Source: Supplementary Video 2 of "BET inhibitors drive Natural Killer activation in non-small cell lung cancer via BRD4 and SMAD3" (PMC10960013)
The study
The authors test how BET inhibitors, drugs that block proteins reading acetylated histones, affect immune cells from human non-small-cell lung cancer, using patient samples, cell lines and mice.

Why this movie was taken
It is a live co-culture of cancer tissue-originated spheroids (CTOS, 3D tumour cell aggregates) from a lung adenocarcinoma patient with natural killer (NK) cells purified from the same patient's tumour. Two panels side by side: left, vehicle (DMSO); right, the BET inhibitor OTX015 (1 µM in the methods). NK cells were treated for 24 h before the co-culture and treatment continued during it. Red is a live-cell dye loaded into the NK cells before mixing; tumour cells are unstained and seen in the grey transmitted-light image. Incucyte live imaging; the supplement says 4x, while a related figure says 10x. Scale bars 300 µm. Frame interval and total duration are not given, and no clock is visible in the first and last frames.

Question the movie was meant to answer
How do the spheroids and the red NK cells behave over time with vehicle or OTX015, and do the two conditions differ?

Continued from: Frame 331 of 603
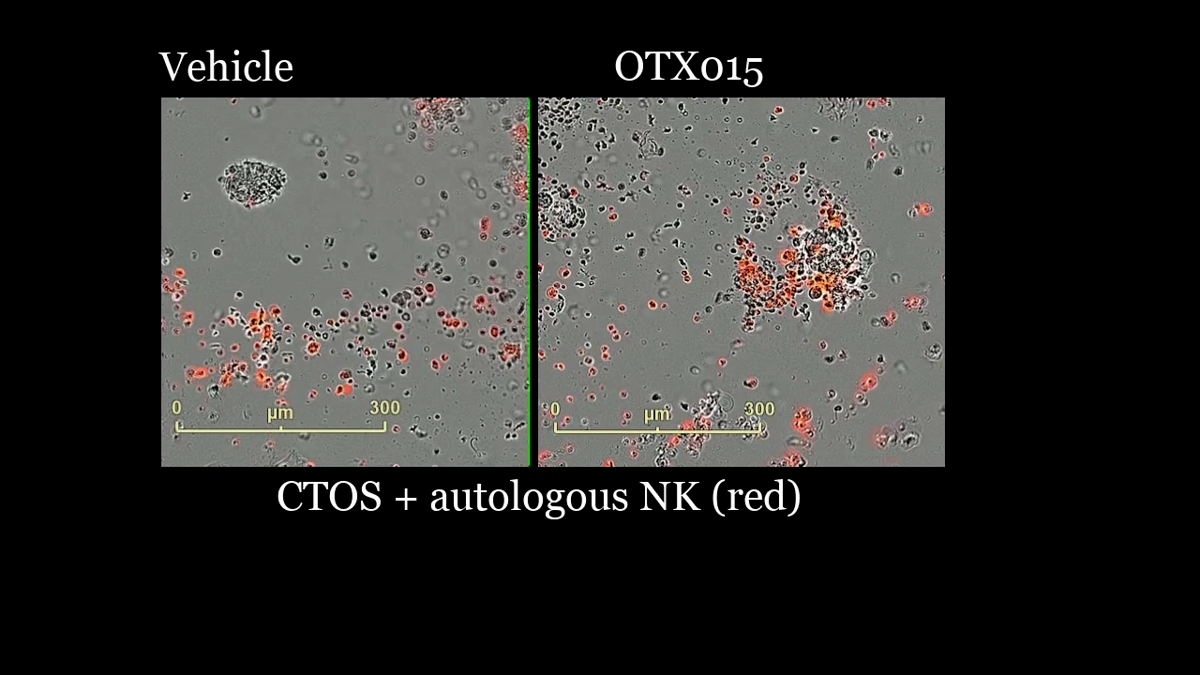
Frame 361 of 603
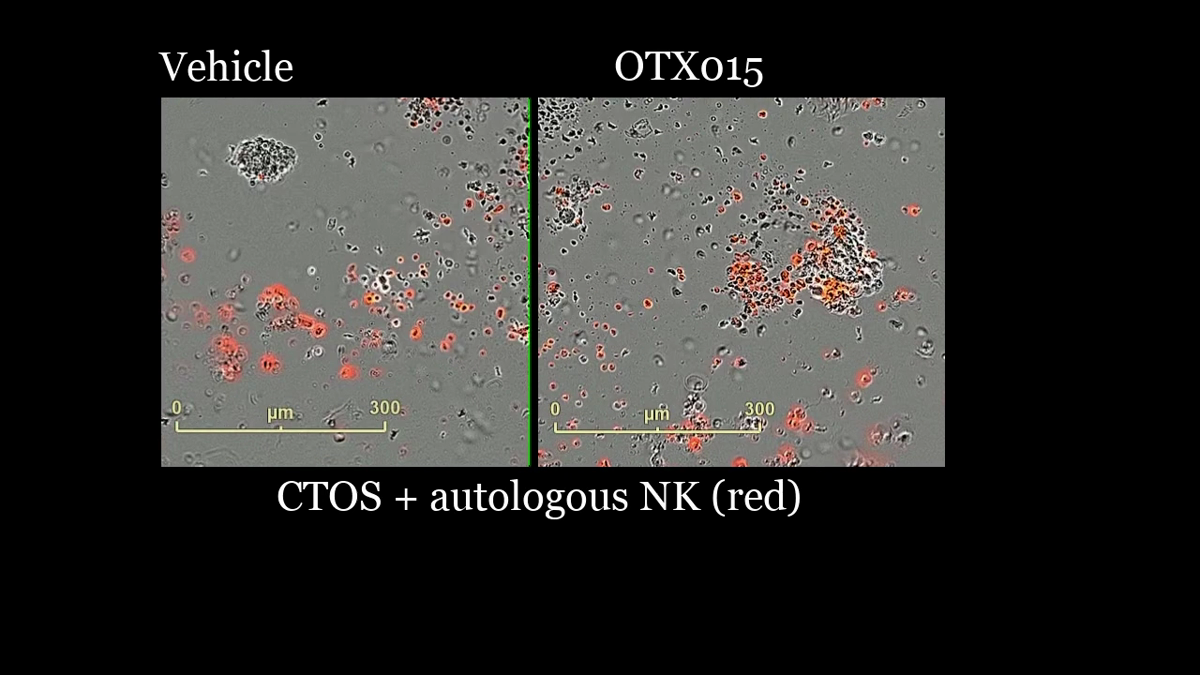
In OTX015, NK cells keep their hold on the tumour. They remain along the side facing the neighbouring labelled group, which has drawn into a tighter ball but is still joined by a bridge of cells, so the two have not separated. The core still spans roughly 120 by 140 µm, with its rounded bodies less sharply outlined; damage could do this, but so could focus or overlying cells. The swollen bodies on the opposite margin are no longer distinct; they may have burst or collapsed after membrane damage, though detachment or a focus change could also explain this. A small, partly visible aggregate elsewhere in the well has gone from compact to loose, with labelled cells on it, which would fit disaggregation under NK attack or direct drug effects.

In vehicle, the spheroid stays cohesive at about 65 by 90 µm. A small labelled spot persists at its edge, so contact there probably was not lost. The main labelled NK cells keep to a band about 150 µm away; they look swollen and merged because they are out of focus, not because they have newly clumped.

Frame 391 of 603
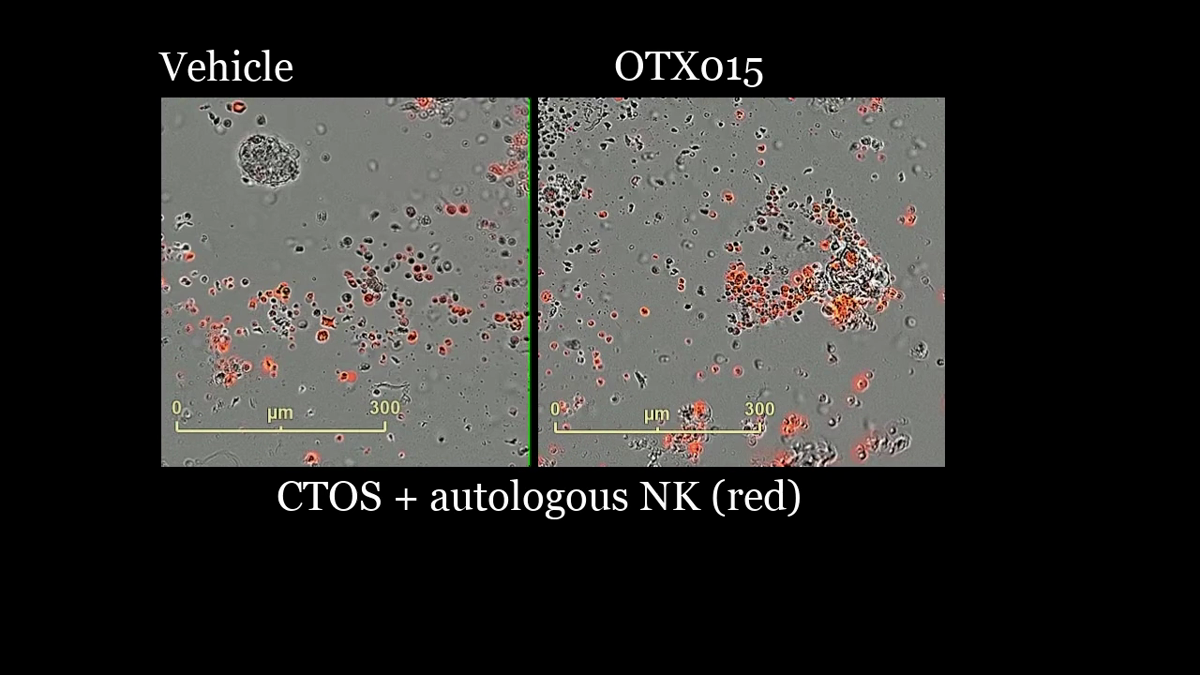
In OTX015, the NK cells that had balled up beside the tumour have spread into a broad band reaching its near side, so the narrow bridge has become a wide, continuous zone of contact. NK cells crawling back onto the tumour would explain this, as would loosening of a clump that was largely NK cells sticking to each other. Others still hold both ends of the core and a few lie over it. Large rounded outlines are distinct in the core, now about 100 µm across, so recognisable tumour cells remain. The smaller core could mean tumour-cell loss, but compaction or a shift in focus would also fit, and no individual death is seen.

In vehicle, the spheroid is rounder and cohesive, about 75 by 90 µm, with only a trace of label at its edge. The distant NK cells, back in focus, resolve into many rounded single cells and small groups at much the same sites, so they have neither dispersed nor moved onto the tumour. One labelled cell lies about 40 µm from the tumour without touching it.

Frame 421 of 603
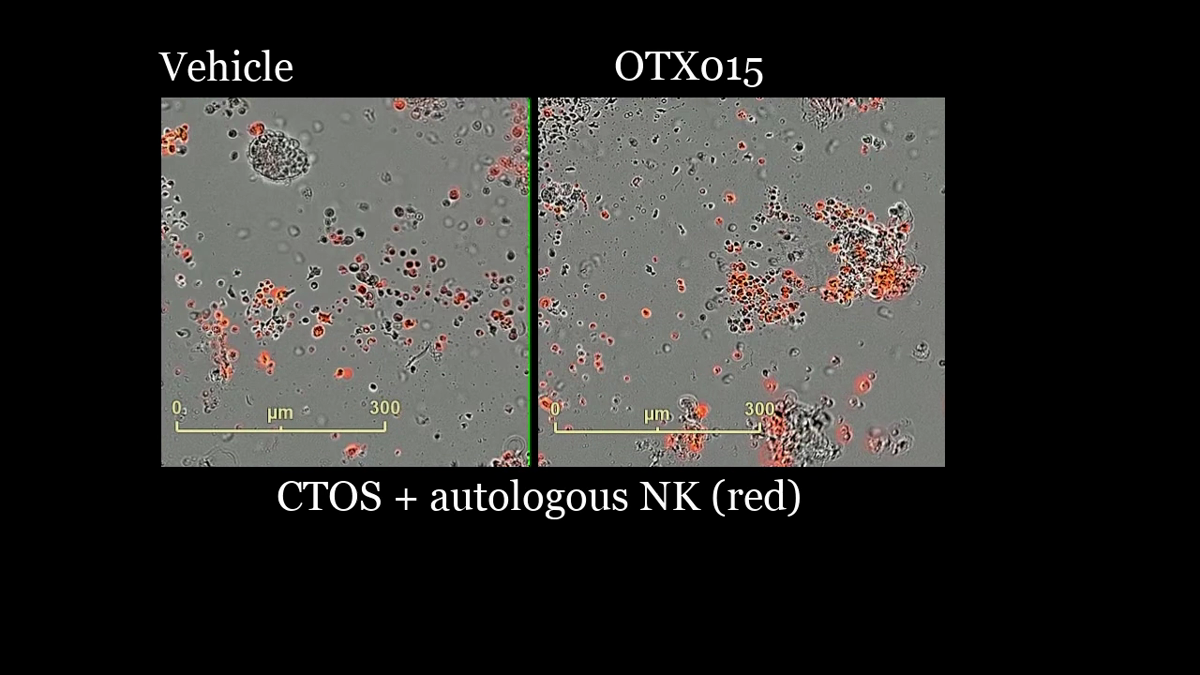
In OTX015, the tumour has moved about 30 µm away from the neighbouring NK group, which stays in place, so only a thin strand still links them and the broad contact zone was temporary. NK cells already on the tumour travel with it and stay packed against it, so these are attached more firmly than those in the band. The core shows fewer large-cell outlines and more small granular bodies, with labelled cells over its middle and densest at one end. Clear, swollen bodies protrude from the far margin, so ballooning recurs there. This fits membrane damage in dying tumour cells, from perforin or direct drug toxicity, but outlines come and go with focus and no single death is seen. A second, loose aggregate now extends into view with labelled cells along one side, suggesting that engagement is not confined to one spheroid.

In vehicle, a labelled cell, probably the one nearby before, now touches the spheroid. The tumour stays cohesive at about 70 by 85 µm; its rounded surface cells are more distinct, without visible shedding.

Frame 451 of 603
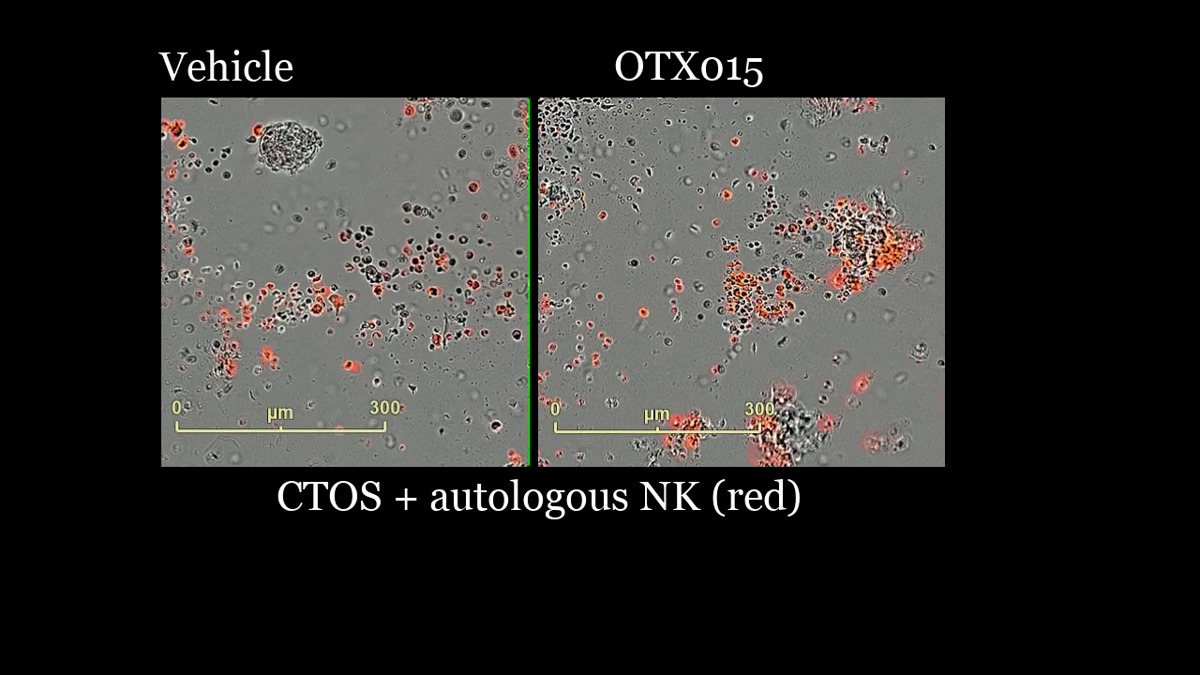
In OTX015, NK cells keep hold of the tumour but concentrate on one flank. They now form a dense labelled wedge on the side facing away from the neighbouring NK group, while the cells that crowded another edge have strung out into a loose chain. This could be crawling or passive spreading of weakly attached cells. The tumour core between them is a narrower granular mass, roughly 75 by 90 µm, and the swollen bodies on its margin are reduced to faint remnants. Bursting of dying cells would fit, but they have faded and reappeared before, so focus or overlying NK cells may explain it. The neighbouring NK group remains apart, and the second aggregate still has labelled cells along one side.

In vehicle, the spheroid stays cohesive at about 75 by 90 µm; much of its small displacement is shared by the cells around it, so it is not clearly the tumour's own movement. A labelled cell still touches its edge, probably the same one, so contact persists without visible breakup while most NK cells stay at a distance.

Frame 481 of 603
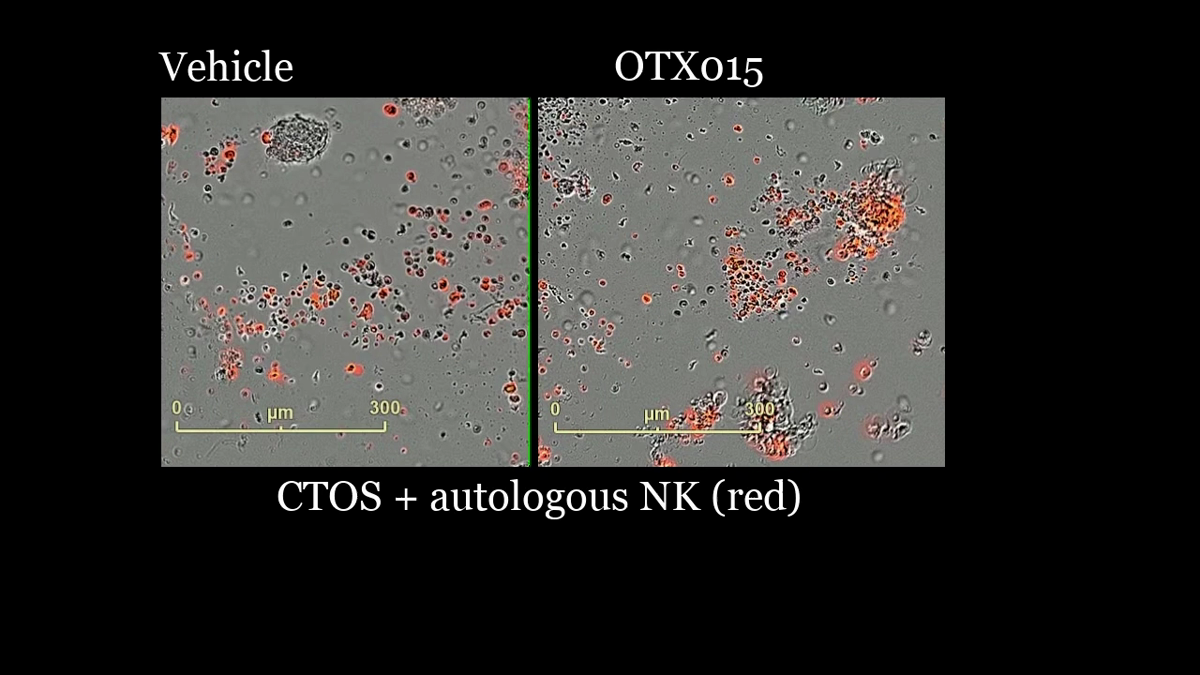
In OTX015, NK cells have gone from a wedge on one flank to a rounded, tightly packed mass about 80 µm across over much of the tumour. The granular core beside them is no longer distinct. NK cells crawling onto the tumour, or the whole aggregate rotating, would both explain this, and since it appears in a single recorded step, the path is unknown. The core may be hidden rather than destroyed. Pale, wispy material and a large clear bubble now line the far margin, which would fit ballooning and lysed tumour cells, from perforin or drug toxicity. The loose chain of cells has gathered into a cluster beside the tumour. The second aggregate is more fully in view, ragged, with label concentrated at one end and clear bodies at its edges, so loosened structure is not unique to the first.

In vehicle, the spheroid stays cohesive at about 70 by 95 µm, with a labelled cell still attached. A small NK cluster now lies about 40 µm away without engaging.

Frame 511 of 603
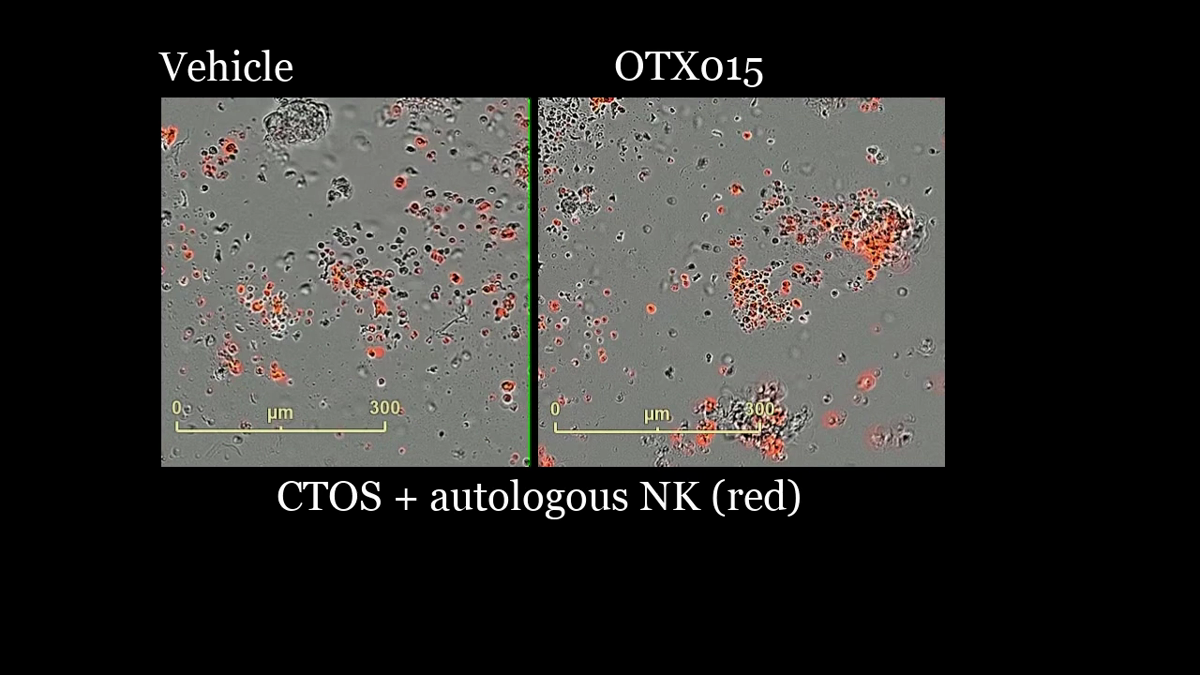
In OTX015, the tumour core is visible again as NK cells shift to the flank facing the neighbouring NK group, so the core was largely hidden last time, not destroyed. NK cells now form a dense wedge there, continuous with the loose cluster beside the tumour, while a coarse granular mass lies exposed on the far side. Crawling or rotation of the whole aggregate could explain this one-step change. Clear, thin-walled bubbles still fringe the exposed margin, keeping tumour-cell membrane damage plausible, whether from perforin or the drug. In the second aggregate, label now extends through more of the body and the gap to its smaller neighbour has narrowed, suggesting deeper NK contact or simple merging.

In vehicle, the attached NK cell is no longer visible, so that contact was long but not permanent. The spheroid has shifted by about 20 µm but stays cohesive, roughly 95 µm wide. Faint bodies beneath it and an unlabelled clump about 50 µm away could be shed cells, but the surrounding cells also rearranged, so drift is equally possible.

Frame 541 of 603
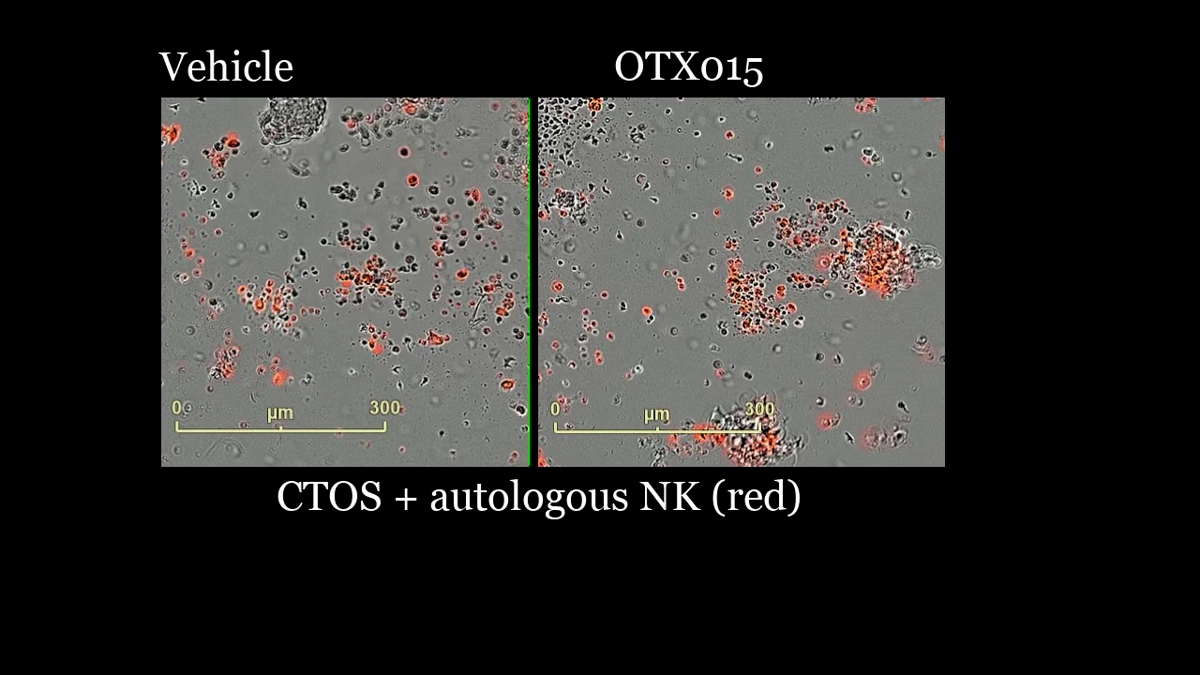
In OTX015, NK cells now lie across the middle of the tumour, replacing the wedge that faced the neighbouring group, while a ragged, unlabelled clump at least 50 µm long juts from the far margin to the edge of the field. The clump could be dying tumour cells losing adhesion, killed by NK cells or by the drug, but it could also be the earlier bubble-fringed material collapsed, turned into view or drifted in. Many small, unlabelled round bodies surround the remaining mass, which is about 110 µm across. The tumour has moved roughly 40 µm while the loose NK cluster beside it stayed in place, so their continuity was brief and those cells were not firmly tied to it. The second aggregate looks more compact with label through its body, which fits merging or contraction with NK cells inside it more than progressive dispersal.

In vehicle, the spheroid is partly out of view but its visible part stays cohesive, about 95 µm wide, with no clear NK attachment. A mixed group of rounded cells, a few labelled, now lies about 25 µm from it. Most other loose cells keep their places in this interval, so a field-wide drift does not explain the group; local crawling, rolling or shedding might.

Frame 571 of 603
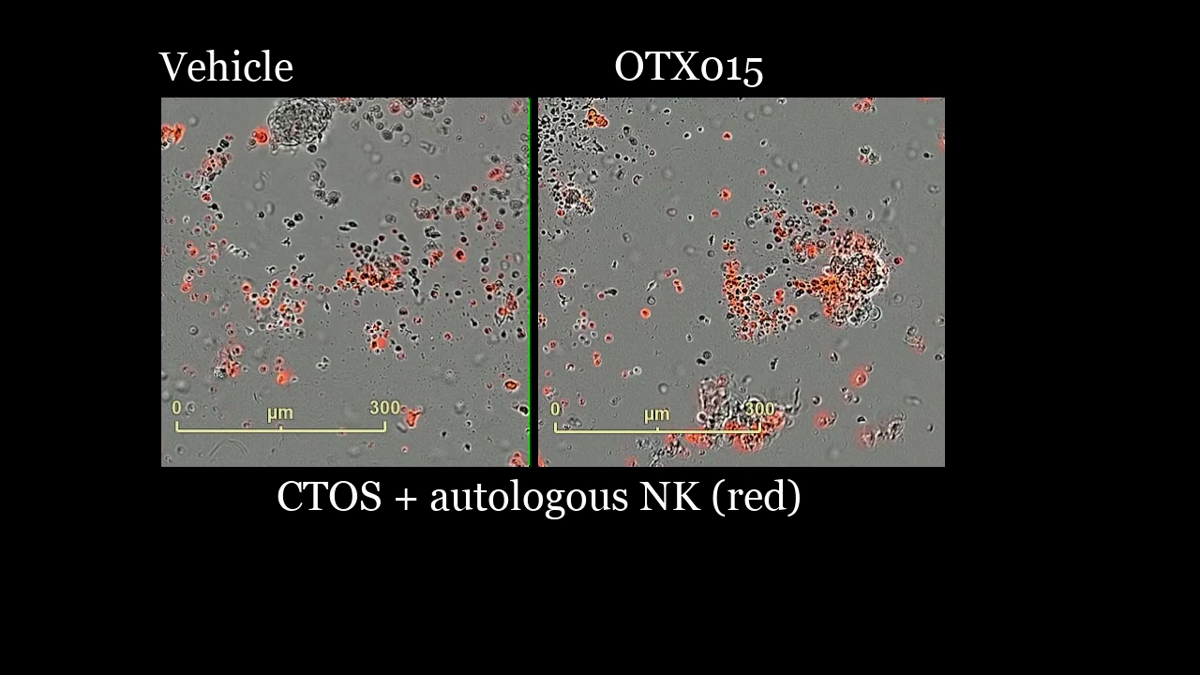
In OTX015, NK cells again concentrate on the side of the tumour facing the neighbouring NK group and on one end, joined to that group by a short chain of labelled cells, while a core of rounded bodies is exposed on the far side. The tumour's far edge has come back about 30 µm toward the group, which itself stays put. The whole aggregate spans about 100 by 140 µm. The ragged clump has gone from the far margin, and clear, thin-walled bubbles now sit at the other end. Rotation of the aggregate would explain both, so the clump need not have been shed; the recurring bubbles still fit tumour-cell membrane damage from perforin or the drug. The second aggregate has put out a pale, granular, largely unlabelled lobe, with label mostly along its opposite side, so my earlier reading of compaction does not hold; loosening or turning is likelier.

In vehicle, the spheroid, still partly out of view, is round and cohesive, about 90 µm wide. The mixed group beside it has spread out, but some of its cells, mostly unlabelled, now lie against the spheroid, so recruitment is not ruled out. One labelled cell lies at the edge on the other side.

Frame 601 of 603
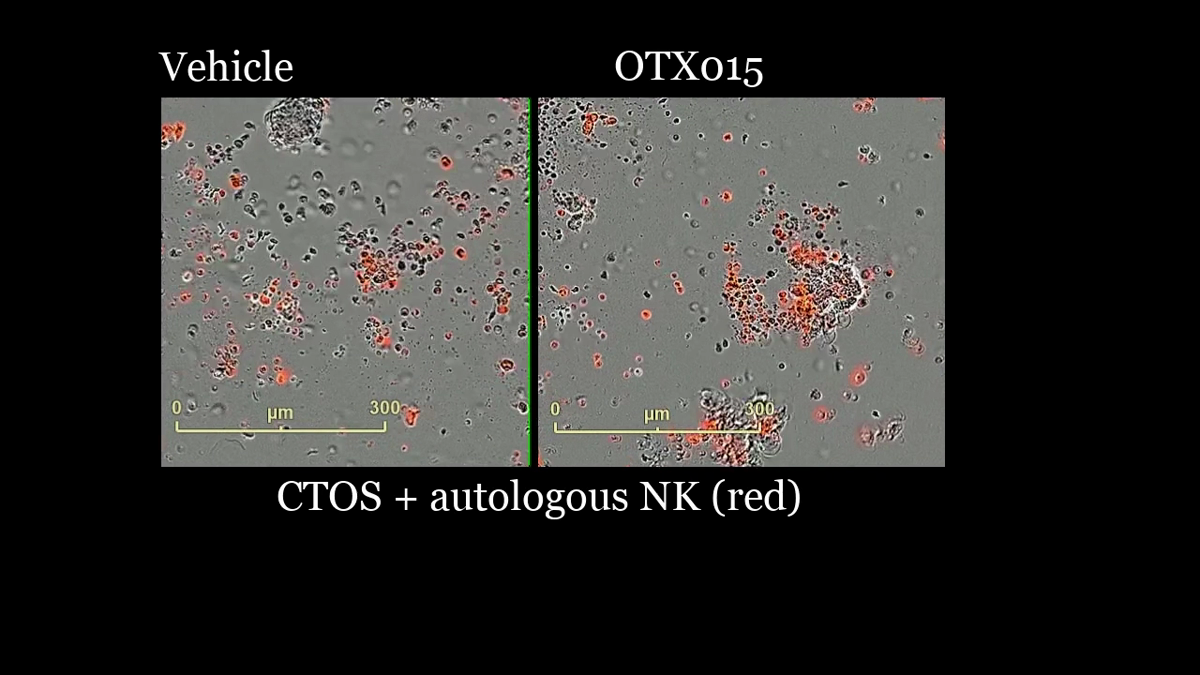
In OTX015, NK cells still hold the tumour as the recording ends, and their contact with the neighbouring NK group is renewed. The tumour's far edge has moved about 30 µm toward that group, and labelled cells now bridge the lower gap; crawling NK cells could pull the two together, but drift or rotation could too. The exposed core, about 85 µm wide, is a crowded mass of small granular bodies, with thin-walled bubbles still at its lower margin. The second aggregate has lost its pale lobe and now shows bubbles and patchy label, so membrane damage is plausible in both.

In vehicle, the labelled cell has left the spheroid's edge, where only faint label remains on another side. The visible tumour stays cohesive, about 85 µm wide.

Overall, OTX015 shows denser, more persistent NK engagement and looser tumour structure. Enhanced killing would explain this, but unequal starting spheroids, no death marker and no drug-only control leave direct toxicity possible.

